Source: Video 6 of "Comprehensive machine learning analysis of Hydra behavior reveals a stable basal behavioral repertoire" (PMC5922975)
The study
The authors film freely moving Hydra and build a computer-vision and machine-learning method that recognises and measures their behaviors, using videos annotated frame by frame by a human observer.

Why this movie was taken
It is one of the example videos of the annotated behaviors, here the response to a chemical stimulus. Hydra vulgaris (AEP strain) polyps lie free in a 3.5 cm plastic petri dish under a widefield dissecting microscope. Reduced L-glutathione, a small molecule used in place of live prey to induce feeding behavior, is given at 45 s. There is a single panel, in greyscale, with no fluorescent marker: light from the side makes the animals bright on a dark background. Two polyps are in view; the caption speaks only of "the animal". Recorded at 5 Hz and sped up 20-fold; the printed clock runs from 0.0 to 499.2 s. No scale bar is given.

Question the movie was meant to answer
What do the polyps do before and after glutathione is added, with which parts of the body, and when?

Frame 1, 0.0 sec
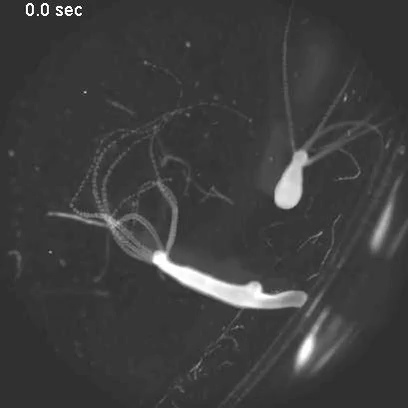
Each Hydra is a two-layered epithelial tube closed by a basal disc at one end, with a mouth on a dome, the hypostome, ringed by tentacles at the other. In Hydra generally, ectodermal epithelial cells carry longitudinal muscle fibres that shorten the body, endodermal cells carry circular fibres that narrow and lengthen it, and a diffuse nerve net coordinates both. Tentacle battery cells hold stinging nematocytes, and prey they puncture leak glutathione. That chemical normally makes tentacles writhe and bend toward the mouth, which then opens. Adding glutathione at 45 s therefore asks whether the feeding program runs without prey to catch or swallow.

For now both polyps look unstimulated, with tentacles trailing far from their mouths in a fishing-like posture. The larger polyp holds its column long and slender, and its thin tentacles look beaded, probably from clusters of nematocytes in battery cells spaced apart by stretch. A small knob where the gastric region meets the paler peduncle is probably an early bud, suggesting a well-fed animal. The smaller polyp has a short, pear-shaped column but extended tentacles, so its body may be partly contracted or foreshortened while its tentacles stay relaxed. One frame cannot show whether either is moving; neither mouth is visibly open.

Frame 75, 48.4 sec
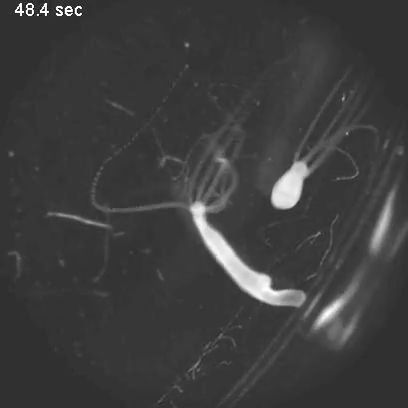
Both polyps rest through the baseline. For 45.8 seconds the large column keeps its length and direction while its tentacles shift only slightly, so there is no sign of spontaneous feeding before the stimulus.

Everything changes between 45.8 and 47.2 seconds, just after the addition at 45. By 48.4 the larger polyp's foot has stayed put, evidently held by the basal disc, while its column has pivoted and bent with little overall shortening. Most of its tentacles sweep across to the opposite side of the head, and the smaller polyp's outlying tentacle swings the same way. Such a sudden movement in a shared direction points to water pushed by the addition rather than muscle-driven feeding. One long tentacle still trails the other way, perhaps with its tip stuck down.

The smaller column is slightly shorter and rounder, possibly an ectodermal contraction to the disturbance, or tilt. Some of the larger polyp's tentacles loop near its head, but three seconds is too early to separate bending toward the mouth from drift.

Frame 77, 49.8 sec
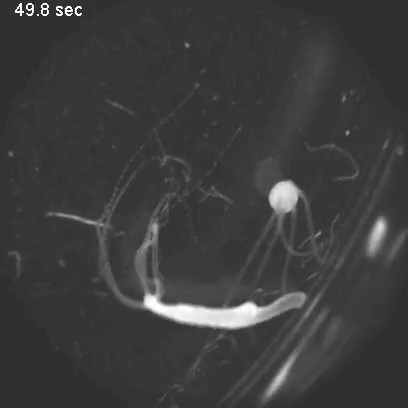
Both polyps are still being carried by moving water, with no sign yet of a feeding response. In 1.4 seconds the larger polyp swings its head far around the attached foot while its column keeps nearly the same length. A body-wall contraction strong enough to move the head that far would probably shorten or sharply curl the column, so it is more likely bending passively. Its tentacles straighten and bunch behind the displaced head rather than bending toward the mouth, and the knob travels with the column, supporting an attached bud.

The smaller polyp's tentacles swing from one side of its body to nearly the opposite side, so the flow has probably reversed or swirled. Its column now looks round: it has probably tipped toward an end-on view, although contraction could contribute. Its tentacles stay long, arguing against a full defensive contraction. The same flow would mix glutathione through the dish, but these movements cannot yet show that either animal has sensed it.

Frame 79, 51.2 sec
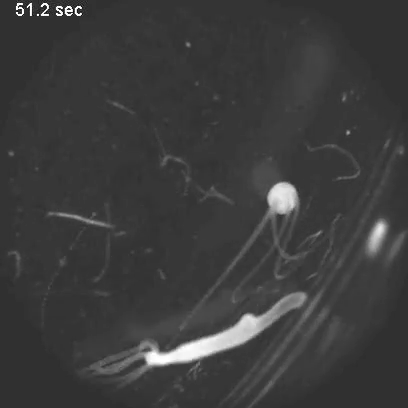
Water movement still dominates, and neither polyp shows a clear feeding response. The larger polyp's head swings further round the anchored foot, and its curved column straightens without shortening. Its tentacles, which pointed across the dish, now stream away from the head nearly in line with the body, as slack tissue would in a current. Their thin, beaded outer lengths, probably those now arcing far beyond the head, seem to lag behind the bases. The tight loop beside the mouth probably comes from a tentacle rooted on the far side of the ring being dragged around. Feeding should instead bring tentacle tips inward.

The smaller polyp's column stays round and about the same size, so any contraction is not progressing. Its longest tentacle now stretches almost to the larger animal's head, while others have hooked ends. Those hooks could be early active bending, but lagging tips in swirling water would look the same. Six seconds after the addition, glutathione may have reached the receptors without yet producing a visible motor response.

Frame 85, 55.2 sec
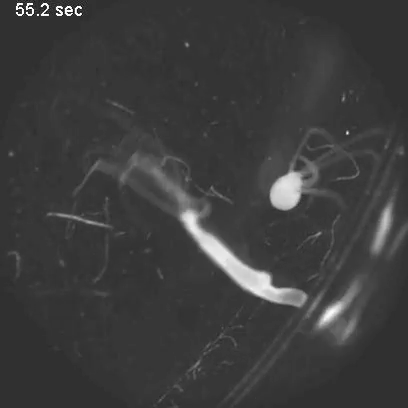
The polyps are mostly being moved again by water, now back the other way. For about 2.5 seconds the larger animal's column drifts only a little. Then, within 1.4 seconds, its head swings widely around the still-attached foot, bending most sharply at the thin peduncle just below the probable bud, where a passive body should flex. The column looks slightly shorter, but a lifted head could foreshorten it: the tentacles streaming past the head look blurred, either from speed or from rising out of focus.

The smaller polyp's tentacles sweep round to the dish wall and its column turns from round to pear-shaped, so the earlier roundness was mainly an end-on view. The hooked tentacle ends noted before soon straightened, which argues against sustained active bending.

New loops sit close to the smaller polyp's head. They could be the start of glutathione-evoked curling toward the mouth, but with the water still moving, only loops that persist or tighten would show it. Neither mouth is visibly open.

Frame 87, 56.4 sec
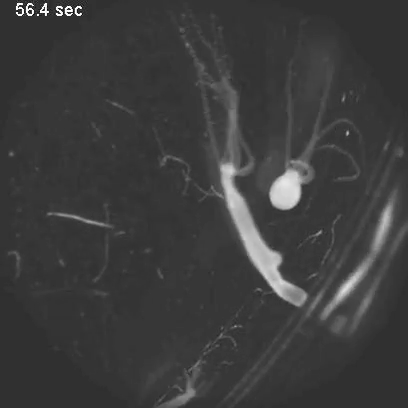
Moving water still explains most of this interval, but one curled tentacle is now a better candidate for a feeding response. In 1.2 seconds the larger polyp's head swings back toward its neighbour around the fixed foot, the peduncle bend partly straightens, and the tentacles stream out beyond the head. The column regains its apparent length, which supports foreshortening rather than contraction a moment ago. Its beaded outer tentacles remain greatly extended, so their longitudinal muscle is probably still relaxed.

The smaller polyp's body barely moves, while two of its tentacles swing out straight. A thick loop beside its head nevertheless persists and now arches across the mouth end. Glutathione may be starting to curl this tentacle, although a far-side base or trapped tip could also hold that shape. The larger polyp's similar loop rides along with its head. Neither mouth is visibly open.

A bright, branched structure newly visible at the field edge may be a third polyp's head, swept into view.

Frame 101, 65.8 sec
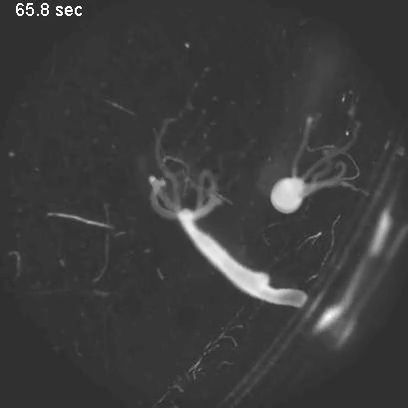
Both polyps now show the first convincing feeding response, about 13 to 15 seconds after glutathione. At 57.8 seconds their tentacles were still long; by 60.4 most had become shorter and thicker, probably as ectodermal longitudinal muscle contracted. The larger polyp's tentacles then curl on both sides of the head, arching up and back by 65.8, a pattern that one current would not easily produce. Its column keeps nearly the same length, so the contraction is largely confined to the tentacles rather than a whole-body withdrawal.

Water is still moving while this starts. A loose body with trailing tentacles, probably the third polyp seen at the field edge, crosses the larger animal's foot at 60.4 seconds and is gone 1.4 seconds later. The larger head meanwhile swings back from its neighbour.

In Hydra, glutathione is thought to act through chemosensory cells that drive the tentacles via the nerve net; unequal contraction around each tentacle would bend it. The two polyps overlapped at 57.8, so touch may have contributed, but the continued curling favours glutathione.

The smaller polyp's tentacles also loop, though its earlier loop across the mouth has opened outward, making it weaker evidence than I suggested. Neither mouth is visibly open.

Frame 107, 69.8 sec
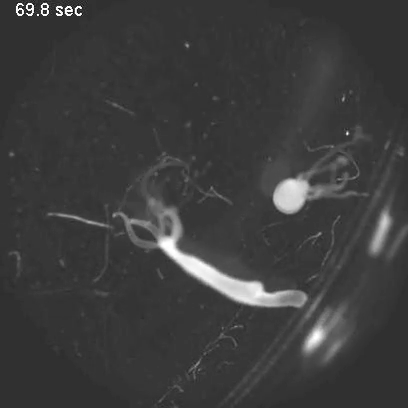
The feeding response is now spreading through the tentacle crowns, while the body columns take little part. The larger polyp's outermost beaded tentacle, still far extended at 65.8, is no longer visible at that reach by 69.8. It has probably been drawn in by contracting ectodermal muscle, though it could have left focus. Its other tentacles stay bowed, forming narrow arches close to the mouth and a wider loop beside it. Curling that persists as the head moves favours active bending over flow.

The column keeps nearly its full length and straightens slightly as the head swings steadily away from its neighbour around the anchored foot. Slow drift or uneven body-wall contraction could both explain this.

The smaller polyp's upright tentacle folds across to join the others and looks shorter, so its crown narrows while its body stays round. A thin, curved strand among them never moves, so it is debris and should not count as tentacle looping. Neither mouth is visibly open.

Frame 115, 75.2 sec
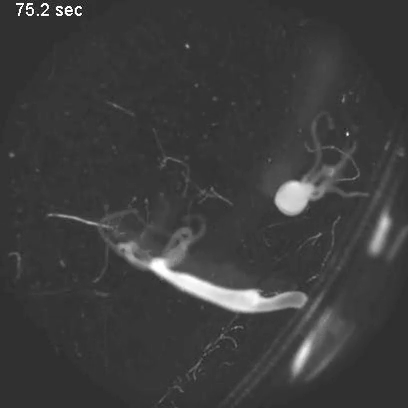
The feeding response is becoming writhing: about 25 to 30 seconds after glutathione, individual tentacles bend, fold and reopen on their own schedules. On the larger polyp's neighbour-facing side, a single narrow arch gives way to a hook, then two loops, which fold into a thick, twisted bundle beside the head. On the other side, the crossed tentacles collapse into a compact curl while another arches widely. Such different movements within one crown suggest local changes in ectodermal muscle contraction, probably patterned by the nerve net, more than one residual current.

The larger column keeps its length as its head swings slowly further round the fixed foot. By about 75 seconds it again points the way it did before the addition, so much of this swing may be elastic return of a bent body wall to its resting posture, not a response to glutathione. Residual water movement could also contribute.

The smaller polyp lifts one tentacle away from the group between 72.4 and 73.8 seconds and hooks its end, while others knot near the head. The crown narrowing noted before was therefore temporary. Its body stays compact, and neither mouth is visibly open.

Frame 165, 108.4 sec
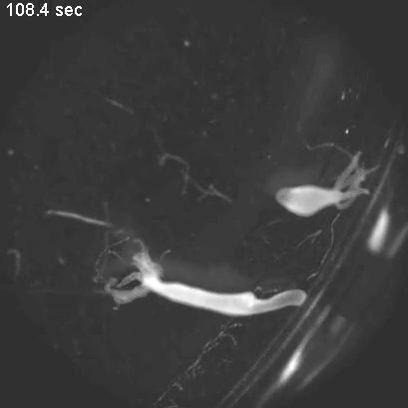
The feeding response is sustained a minute after glutathione, with the tentacles working nearer the mouth. On the larger polyp, the folded bundle opens into wide loops at 80.4 seconds and draws together by 87.2, and the crown is mostly short and thick by 108.4. One tentacle still reaches out long and thin at 92.4 but is no longer at that reach by 97.8. Individual tentacles therefore seem to relax and contract in turn, as expected if ectodermal muscle is driven in repeated bouts rather than one lasting contraction.

The larger column keeps its length while the head creeps a few degrees past its direction before the stimulus. So long after the addition, uneven body-wall tone explains this better than drift or elastic return.

The smaller polyp's body changes from round to spindle-shaped mostly between 80.4 and 87.2, exposing a paler foot end. It has probably tipped side-on, though endodermal circular muscle may also be lengthening it. Its tentacles gather into a shorter, tangled group. Neither mouth is visibly open.

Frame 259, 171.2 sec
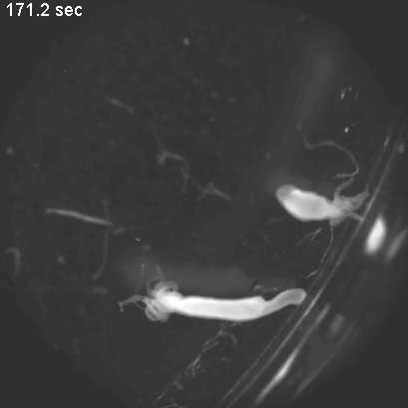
The feeding response has moved from writhing to tight curling over the mouth, about two minutes after glutathione. On the larger polyp, the open loops draw into a compact knot by 119 seconds. One tentacle still stretches out at 129.8 but has lost that reach by 140.4, and by 151.2 most of the crown is packed against the hypostome. At 171.2 the tentacles form small coils at the head, with only thin ends projecting. In another Hydra species all animals had fully curled tentacles about two minutes after glutathione (PMC4212090), so this timing fits. With no prey to hold, this would be the movement that normally presses food to the mouth.

The larger column now shortens by roughly a tenth, with the probable bud ending nearer the attached foot, so the body is no longer wholly uninvolved; gradual ectodermal contraction is likely, though tilt could add to it.

The smaller polyp's tapered head end broadens and its body tilts, mostly after 140 seconds, while its tentacles shorten and gather closely. The long thread beside it is probably the stationary debris strand, now uncovered. Neither mouth can be seen behind the tentacles, so opening remains untested.

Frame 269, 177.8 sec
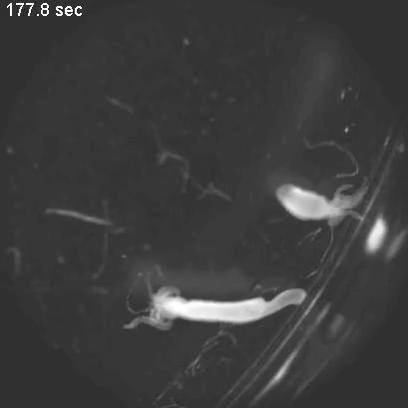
The feeding response remains active more than two minutes after glutathione, and the tight curl at the larger polyp's mouth turns out to be one phase of a continuing cycle rather than an end posture. Between 172.4 and 175.2 seconds, the coil on the side away from its neighbour opens into a thick, bent tentacle reaching outward, while a thin, beaded one bows beside the head. The opened tentacle stays thick, so it has probably evened out contraction between its two sides more than fully relaxed. The beaded one is probably stretched, with its muscle slack. Curls on the neighbour-facing side persist throughout, so control is still local to each tentacle.

The smaller polyp bends a tentacle that had reached to the debris strand back into a hook by 177.8, so its crown is working too. Both columns hold their shape, so the larger one's modest shortening has paused. The tentacles still hide both mouths.

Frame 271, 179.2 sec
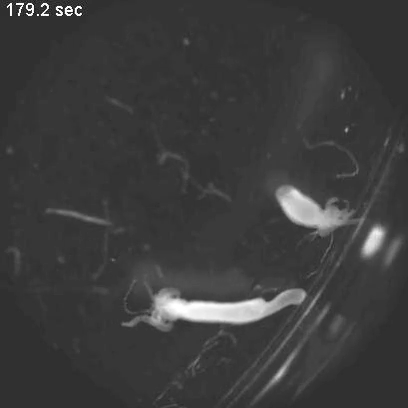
The smaller polyp now adds a quick body movement to its feeding response. In 1.4 seconds its head end swings toward the larger polyp while its pale foot end stays put, and the column tilts with only slight apparent shortening. Ectodermal longitudinal muscle contracting mainly on the side facing the larger polyp would bend it this way, though a weak overall contraction or a tilt in depth could contribute. A current is unlikely, because the nearby debris and the larger polyp's column hardly move.

Its crown draws in at the same time. The tentacle reaching furthest along the dish wall loses that reach, and two hooks now arch close to the head, so tentacle muscle is probably contracting together with the body wall. Another tentacle instead straightens with its tip fixed at the wall as its base moves away, perhaps because the tip is stuck there.

The larger polyp keeps its curls, with only small shifts in its outreaching tentacles. Neither mouth is visible.

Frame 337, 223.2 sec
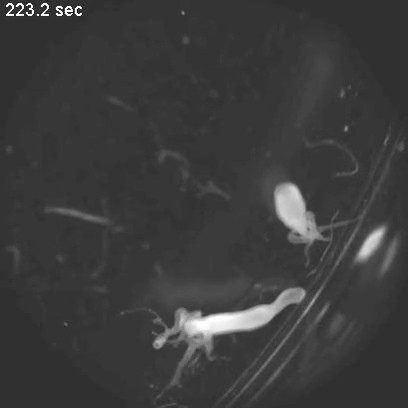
The feeding response continues nearly three minutes after glutathione, with the larger polyp's crown alternating again from tight curling to reaching. Its tentacles stay packed around the head until about 202 seconds, then several uncoil by 208 and spread by 223, some still thick, so tentacle muscle is probably redistributing its contraction rather than simply relaxing. A ring with a dark centre beside the head at 208 could be mistaken for an open mouth, but it moves out on a stalk by 223, so it is more likely a coiled tentacle end.

The body is now clearly involved. The larger column shortens by about a sixth in 45 seconds, leaving it roughly a quarter shorter than at rest, as its head swings slowly around the fixed foot. Gradual, uneven ectodermal contraction is likely, though some tilt out of the image plane could exaggerate it. Its bud-like shoulder flattens, leaving the bud identification less certain.

The smaller polyp's head keeps swinging toward its neighbour, more slowly than before. Its wall-directed tentacle lengthens between the receding head and the same wall point, strengthening the case for a stuck tip, while others form tight hairpins beside the head. Neither mouth can be identified.

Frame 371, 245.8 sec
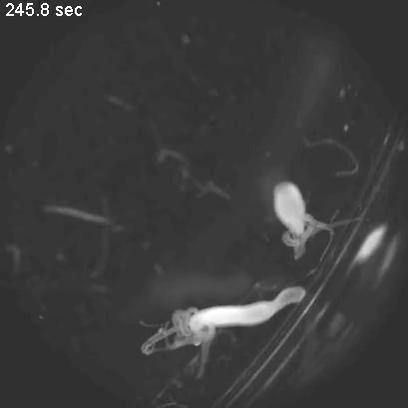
The feeding response keeps cycling more than three minutes after glutathione, with no sign yet of the tentacles tiring or adapting. In the larger polyp, several tentacles swing together into a thick bundle beyond the head by 231 to 234 seconds, then separate. By 239 those facing its neighbour have coiled against the head, while others still reach out, and one ends the interval folded into a long hairpin. The ringed end on a stalk disappears during the bundling, which supports a coiled tentacle rather than a mouth. Coiling and reaching at once within one crown probably reflect local patterning of tentacle muscle by the nerve net. The column loses only a few percent more, so its gradual shortening has largely paused, though it stays well short of its resting length.

The smaller polyp's head swing has nearly ended, but one thick tentacle hooks out, presses in and hooks out again before coiling tightly by 245.8. Another briefly straightens back alongside the column at 241.8, then loses that reach within four seconds. Both mouths remain hidden.

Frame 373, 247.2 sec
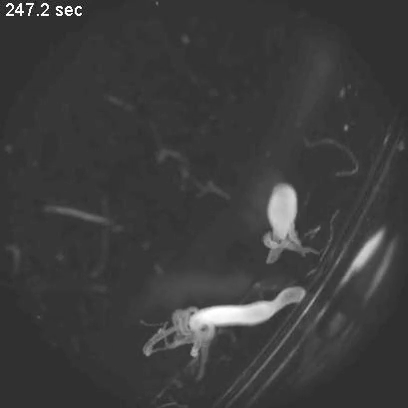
The smaller polyp has probably just broken free of its tether at the dish wall. In 1.4 seconds the tentacle stretched to the wall disappears from that path, while the head end swings about 20 degrees away from the wall and the foot end barely moves. This supports the earlier idea of a stuck tip. Ectodermal contraction on the side away from the wall may have pulled it loose, or the stretched tissue may have recoiled once it let go; which came first is not resolved. The column hardly shortens, so this is mainly a pivot, and the still debris and larger column argue against a current.

The crown keeps its feeding curl through the swing, with a coil still beside the head and thick tentacles crossing over the mouth end. The short isolated piece near the wall was already lying there before glutathione, so it is debris uncovered by the swing, not a torn tentacle end.

The larger polyp's column is unchanged, but one tentacle beside its head tightens into a ring. Neither mouth is identifiable.

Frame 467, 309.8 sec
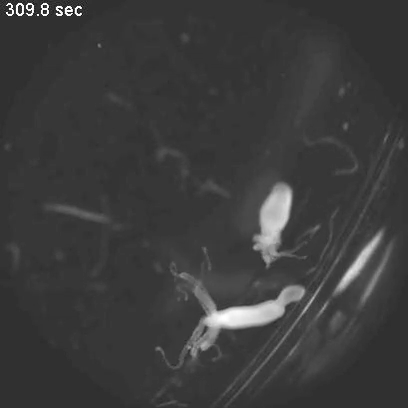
The feeding response persists more than four minutes after glutathione, but the larger polyp's crown shifts from packed coils toward reaching. One broad curl remains at 257.8 seconds; by 268 to 279 it has opened, and the tentacles then spread, re-bend and regroup. One stretches toward its neighbour at 299.2, and by 309.8 the crown has split into two bundles with slender, curling ends. Tentacle longitudinal muscle is probably contracting less or more evenly. This may be an early waning of the response, or just another outward phase of the cycle.

Its column shortens by roughly a seventh toward the fixed foot, and the shoulder above the peduncle sharpens, so the earlier pause was temporary. It now appears nearly 40 percent shorter than at rest, and slow ectodermal contraction is likely. The column is only about a tenth wider, less than contraction at constant volume would give, so tilt or loss of gut fluid probably adds to the apparent shortening.

The smaller polyp still cycles: tight rings at 257.8, reaching at 268.4, a backward fold at 299.2, then most tentacles drawn in by 309.8. The piece by the wall stays put as tentacles come and go, as debris should. Neither mouth is visibly open.

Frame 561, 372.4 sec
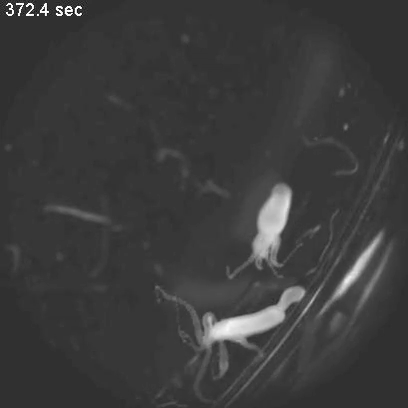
Both polyps are still feeding more than five minutes after glutathione, but their crowns now spend more time spread than packed over the mouth. The larger polyp's tentacles fan out by 320 seconds, thicken and draw in around a tight ring by 330, then spread again. From 340 onward one tentacle stays folded or coiled beside the head while others reach out long and smooth, and one finally lies back along the column. Ectodermal muscle is therefore strongly contracted in one tentacle and probably slack in its neighbours. This favours a waning response, though neither crown has returned to its far-trailing resting posture.

When the tentacles part, the larger polyp's hypostome shows as a blunt, smooth tip with no obvious gape; a small opening would be missed. Its column stops shortening while its head tilts slightly toward the wall.

The smaller polyp coils tightly at 330, re-extends by 340, and by 372 fans out slender tentacles with small hooked ends. One lines up with the debris by the wall, perhaps touching it.

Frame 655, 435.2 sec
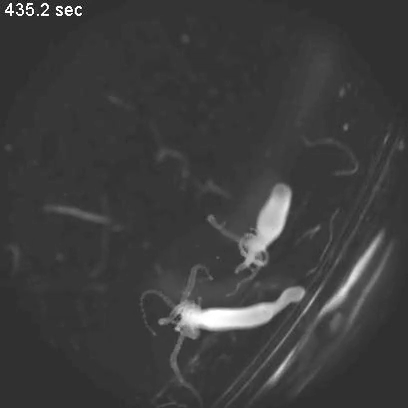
The feeding response is still cycling six and a half minutes after glutathione: both crowns coil tightly again, which weakens my suggestion that it was waning. The larger polyp's spread tentacles gather beyond its head by 383 seconds, coil into a knot by 394 to 404, and partly unfold as thick arches by 424. At 435 some are packed around the hypostome while others reach out, so tentacle muscle is still controlled locally.

Both columns lengthen while their tentacles go on curling, so body length is not tied to the tentacle response. The larger regains 15 to 20 percent and its shoulder above the peduncle smooths out, probably through ectodermal relaxation, perhaps with endodermal circular contraction, though less tilt could contribute. It remains shorter than at rest. The smaller lengthens by about a tenth as it narrows slightly, as real elongation should. A shoulder that changes with body length further weakens the larger polyp's bud identification.

The smaller polyp extends tentacles to its neighbour's peduncle at 394 to 404, perhaps touching it without provoking an obvious contraction. It draws them in by 415, folds some back along its body at 424, then curls them into rings around its mouth end by 435. The piece at the wall stays put. Neither mouth is identifiable.

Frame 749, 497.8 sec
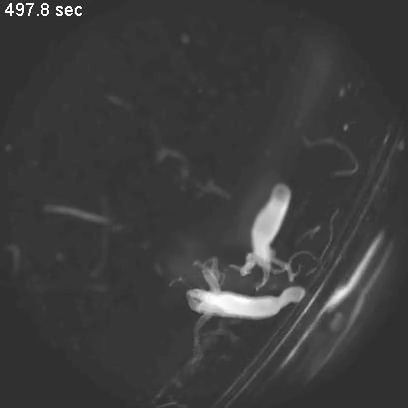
The feeding response is still running seven and a half minutes after glutathione, as recording ends. Both crowns complete another cycle. The smaller polyp's rings open by 446 seconds into long, slender tentacles, some reaching its neighbour's foot and tentacles. At about 479 to 484 most of these pack into a compact ball at its mouth end, while one stays stretched to its neighbour's foot; the ball then unfolds, and short hooks have formed by 498. The larger polyp keeps some beaded tentacles extended until at least 484 while others stay looped beside its head, then draws most of them in by about 496. Contraction of longitudinal muscle therefore still varies from tentacle to tentacle, and neither crown has regained its resting posture.

The larger column changes little in length, staying about a quarter shorter than at rest, while its head swings slowly toward its neighbour, probably through uneven body-wall tone. The smaller column goes on lengthening and stays slender, probably through endodermal circular contraction with ectodermal relaxation.

At 498 the larger head end carries a hollow-looking outline. Tentacles folded back over the hypostome are the likelier cause, but a gaping mouth cannot be excluded. The smaller polyp's hypostome, exposed at 446, shows no obvious gape. The movie thus shows sustained tentacle feeding movements, with mouth opening unproven.

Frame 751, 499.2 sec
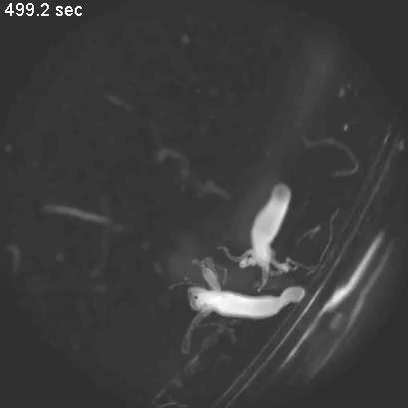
The feeding response is still active in the last frame, more than seven and a half minutes after glutathione, and single tentacles change within 1.4 seconds while both columns hold still. On the smaller polyp, a tentacle on the side away from the wall straightens into a longer reach, while the hooked tentacles on the wall side fold up against the head. The thin arch toward the wall flattens as well. Water flow is unlikely, because the debris stays put and tentacles in the same crown move differently, so local changes in longitudinal muscle tone are the better explanation.

The larger polyp's wall-side tentacle swings outward and ends in a blunt, probably curled tip, having lost its longer reach. The hollow outline at its head shrinks to a small dark spot. A gap between tentacles folded over the hypostome would close this way as they shift, but a narrowing mouth remains possible, so mouth opening stays unproven.

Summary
Hydra feeding normally begins when glutathione from punctured prey activates chemosensory pathways, and the nerve net is thought to drive the tentacles toward the mouth. Here both polyps rested with tentacles trailing until 45.8 seconds. From 47 to about 58 seconds, water moved by the addition swung their bodies and tentacles while their feet stayed put; another body, probably a third polyp, was carried past at 60. By 60 to 66 seconds tentacles shortened, thickened and curled, probably through ectodermal longitudinal muscle contraction. By 75 seconds neighbouring tentacles bent independently. From about 119 to 171 seconds the larger polyp's crown packed tightly over its hypostome, close to the two minutes reported for full curling in another Hydra species (PMC4212090). Both crowns then alternated between coiling and reaching until 499 seconds, with no return to the resting posture, so an apparent waning at 310 to 372 seconds was only a phase. The columns changed more slowly. The larger kept its length for the first minute, then shortened gradually until it looked nearly 40 percent shorter by 310 seconds, and partly re-lengthened after 372. The smaller lengthened and narrowed late in the movie. It also pivoted toward its neighbour, quickly at 178 to 179 and 246 to 247 seconds, the latter probably after a stuck tentacle came free.

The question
The movie answers this partly. Before glutathione, both polyps hold their tentacles extended and show no feeding movements (0.0 seconds). Movements up to 56.4 seconds are mostly passive. The response starts about 13 to 15 seconds after addition and is carried by the tentacles, which shorten, curl and writhe around the mouth: tight coils at 171.2, coils beside reaching tentacles at 247.2, and continued activity at 499.2. It differs from the spontaneous contraction burst filmed in the same study, where column and tentacles shorten together within about 20 seconds. Here the larger column shortens over minutes, and tilt or loss of gut fluid may exaggerate the change. Mouth opening is unproven: tentacles usually hide the hypostome, and the dark spot at 499.2 is ambiguous. Without a water-only addition, the response cannot be attributed to glutathione alone, although its long persistence favours it.

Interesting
1. Tentacles in one crown coil and extend out of step, for more than seven minutes. Each may have its own local rhythm, loosely coupled through the nerve net. I am confident of the asynchrony but not of its cause. Calcium imaging of tentacle neurons and muscle, with glutathione washout, would test this.

2. Both heads travel widely around fixed feet. The larger regains its starting direction by about 75 seconds, probably by elastic return, then swings about 30 degrees past it by 337 seconds and partly back. The smaller ends almost reversed and facing its neighbour. The pivots are clear; orientation toward the neighbour is a guess, and a pulling tentacle or uneven body-wall tone could explain it. Compare isolated and paired polyps, with and without glutathione.

3. The larger polyp's knob is distinct at 0.0 and 56.4 seconds, a shoulder at 171.2, and not distinguishable by 499.2. It could be an early bud turned out of view by body rotation, or a local bulge that flattened. I cannot choose between these. Two-angle imaging and following the animal for a day or two would show whether a bud forms.

